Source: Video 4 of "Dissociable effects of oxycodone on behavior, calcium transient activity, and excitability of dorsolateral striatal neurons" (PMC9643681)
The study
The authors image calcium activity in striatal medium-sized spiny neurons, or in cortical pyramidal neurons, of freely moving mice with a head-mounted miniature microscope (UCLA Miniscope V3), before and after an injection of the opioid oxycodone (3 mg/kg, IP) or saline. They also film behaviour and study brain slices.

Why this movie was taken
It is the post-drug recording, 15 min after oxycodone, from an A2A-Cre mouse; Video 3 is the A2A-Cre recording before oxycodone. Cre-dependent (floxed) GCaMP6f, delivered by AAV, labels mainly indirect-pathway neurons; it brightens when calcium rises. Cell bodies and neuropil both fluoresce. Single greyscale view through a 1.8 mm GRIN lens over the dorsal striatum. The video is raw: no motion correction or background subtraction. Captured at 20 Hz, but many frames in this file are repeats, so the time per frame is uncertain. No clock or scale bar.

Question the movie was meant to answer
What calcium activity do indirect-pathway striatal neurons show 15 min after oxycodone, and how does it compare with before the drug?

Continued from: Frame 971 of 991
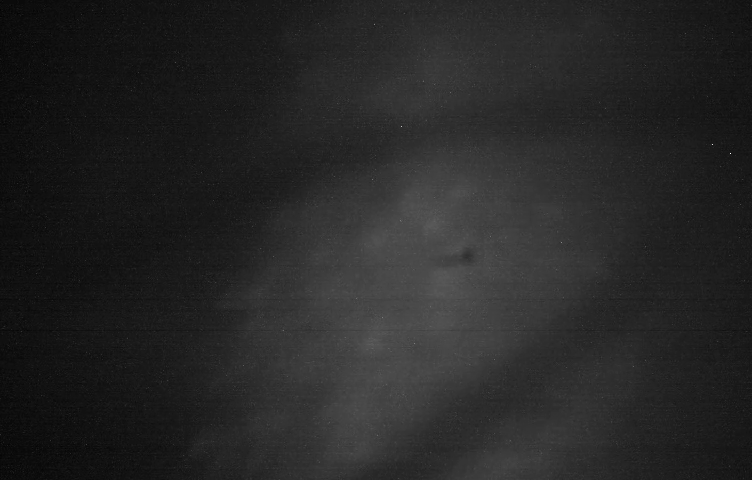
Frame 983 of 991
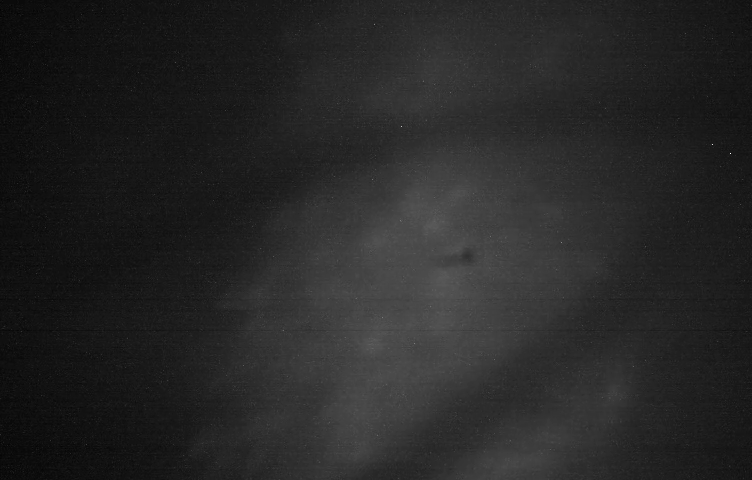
A labelled indirect-pathway neuron beyond the diagonal dark band below the dark mark now appears to fire, and the tissue around it brightens too. That island of glow strengthens from about mid-interval, then a roughly soma-sized patch emerges near its outer edge within a few frames and is still climbing at the end. It lies more than a soma-width from the cell that fired across the band shortly before and was flat until now, so this is a different cell. It is probably loading calcium during a spike burst. The brightest part of the halo lies several soma-widths from the patch, which points to neighbouring dendrites or blurred cells depolarized by shared cortical or thalamic input, more than to light scattered from this soma.

A faint patch beyond the upper dark band also lifts briefly at about the same time, so the input may reach further. The main labelled region gains almost nothing over this stretch, and the cell with the elongated patch stays silent, so no wave crosses the whole field. A small focal shift would not easily explain such localized rises. A decay has yet to confirm the transient. Quiet after oxycodone is again punctuated by local activity.

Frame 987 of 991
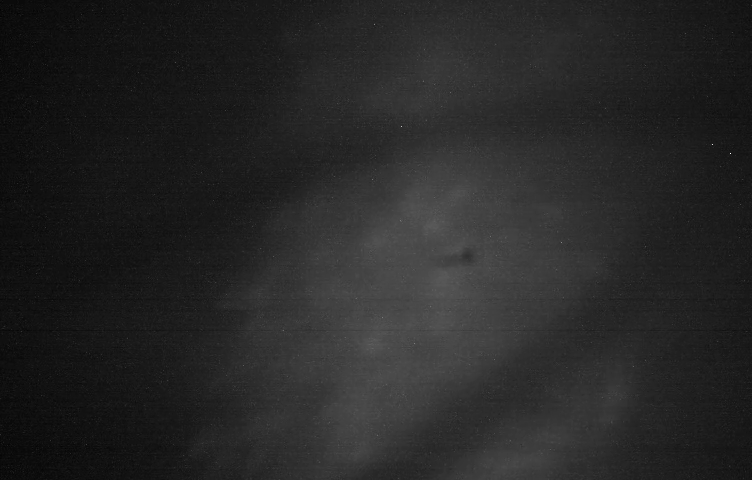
The indirect-pathway neuron beyond the diagonal dark band has passed its calcium peak and is starting to recover. Its soma-sized patch is little changed at first, then dims into a softer, more drawn-out smear, while the surrounding island of glow stays up. Its firing has probably stopped or slowed, letting extrusion and uptake outpace calcium entry. The patches near the dark mark and the deeper patch keep their contrast, so a loss of focus is unlikely to explain the drop. This beginning of a decay supports a real transient, though the fall is still incomplete.

The persisting halo now looks less like scattered light from this soma alone, which should have dimmed with it. Nearby dendrites or blurred cells may still hold calcium, or the island may simply have a high resting glow. The main labelled region shows no new flash, so this activity after oxycodone remains local.

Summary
Indirect-pathway spiny neurons are GABAergic cells that rest at strongly negative potentials and, in other work, fire when cortical and thalamic inputs converge. Spikes admit calcium, which brightens GCaMP6f; clearance dims it. Without a reliable clock, I time events by frame.

From frame 1 to about 308 the cells stayed near rest. Then a cell across the diagonal dark band (from 309) and one above the dark mark (from 313) fired almost together, with a local swell of neuropil; they peaked near 321 and decayed to about a tenth of peak by 393. Apart from one very faint flicker near 519, no cell fired until about 915. Then a previously invisible cell and another across the band rose together, peaked at 923–927 and faded by about 971. Their onset coincided with a 1–2% brightening of neuropil across the field, which collapsed by about 935. From 979 a third, separate cell beyond the band fired within a brightening island of neuropil; it peaked near 983, and a second lobe beside it was brightening as the movie ended.

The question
Fifteen minutes after oxycodone, labelled indirect-pathway neurons show few transients: five clear cells in three brief episodes, plus a second lobe at the last of them. They are not silenced, and near-coincident firing survives.

Video 3, before oxycodone, shows the same field with the same cells in place and is far busier: by one detection rule, about 51 active sites and 138 transients, against 6 and 6 here over the same number of frames. Of the 51 sites, 45 show no clear transient after the drug. Neuropil fluctuation is about nine times smaller too, whereas mean brightness falls only about 15%, much of it also lost from the dark margin. Activity is therefore strongly reduced in this pair of recordings.

The cause is not settled. Restraint by mu-opioid receptors or D2 receptors would do this; in slices, opioid agonists suppress thalamic and some cortical inputs to spiny neurons [PMC6541437; PMC5882774]. But before the drug, the cells were almost as quiet (about one transient per 100 frames) while the tissue lay still, around frames 500–800, and most transients came while it was being displaced. If displacement tracks movement, a calmer animal could explain part of the drop. One animal without a saline pair here cannot separate these.

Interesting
1. Recruitment fell more than event size. Three of four cells active in both movies gave transients about 75–90% as large after the drug as before, and the fourth about half. This suggests that fewer inputs reach firing threshold, more than that each burst admits less calcium. Confidence is moderate for the pattern, low for the cause. Test: motion-corrected traces of matched cells, with drug and saline, compared at equal locomotion.

2. The steady deeper patch fired repeatedly before oxycodone, in some of the larger transients of that movie, yet not once after it. It is therefore a capable neuron that fell silent, not merely a dim structure. Confidence is high that it stayed silent here, low that the drug alone did it. Test: follow such cells through drug washout or an opioid antagonist.

3. Neuropil rose with the somata but fell first, locally near frame 320 and broadly near 915–935. Shared input may reach many dendrites while few cells burst; small focal changes may exaggerate the broad rise. Confidence is moderate for the local event, low for the broad one. Test: two-photon imaging with soma-targeted GCaMP beside dendritic imaging, aligned with behaviour.

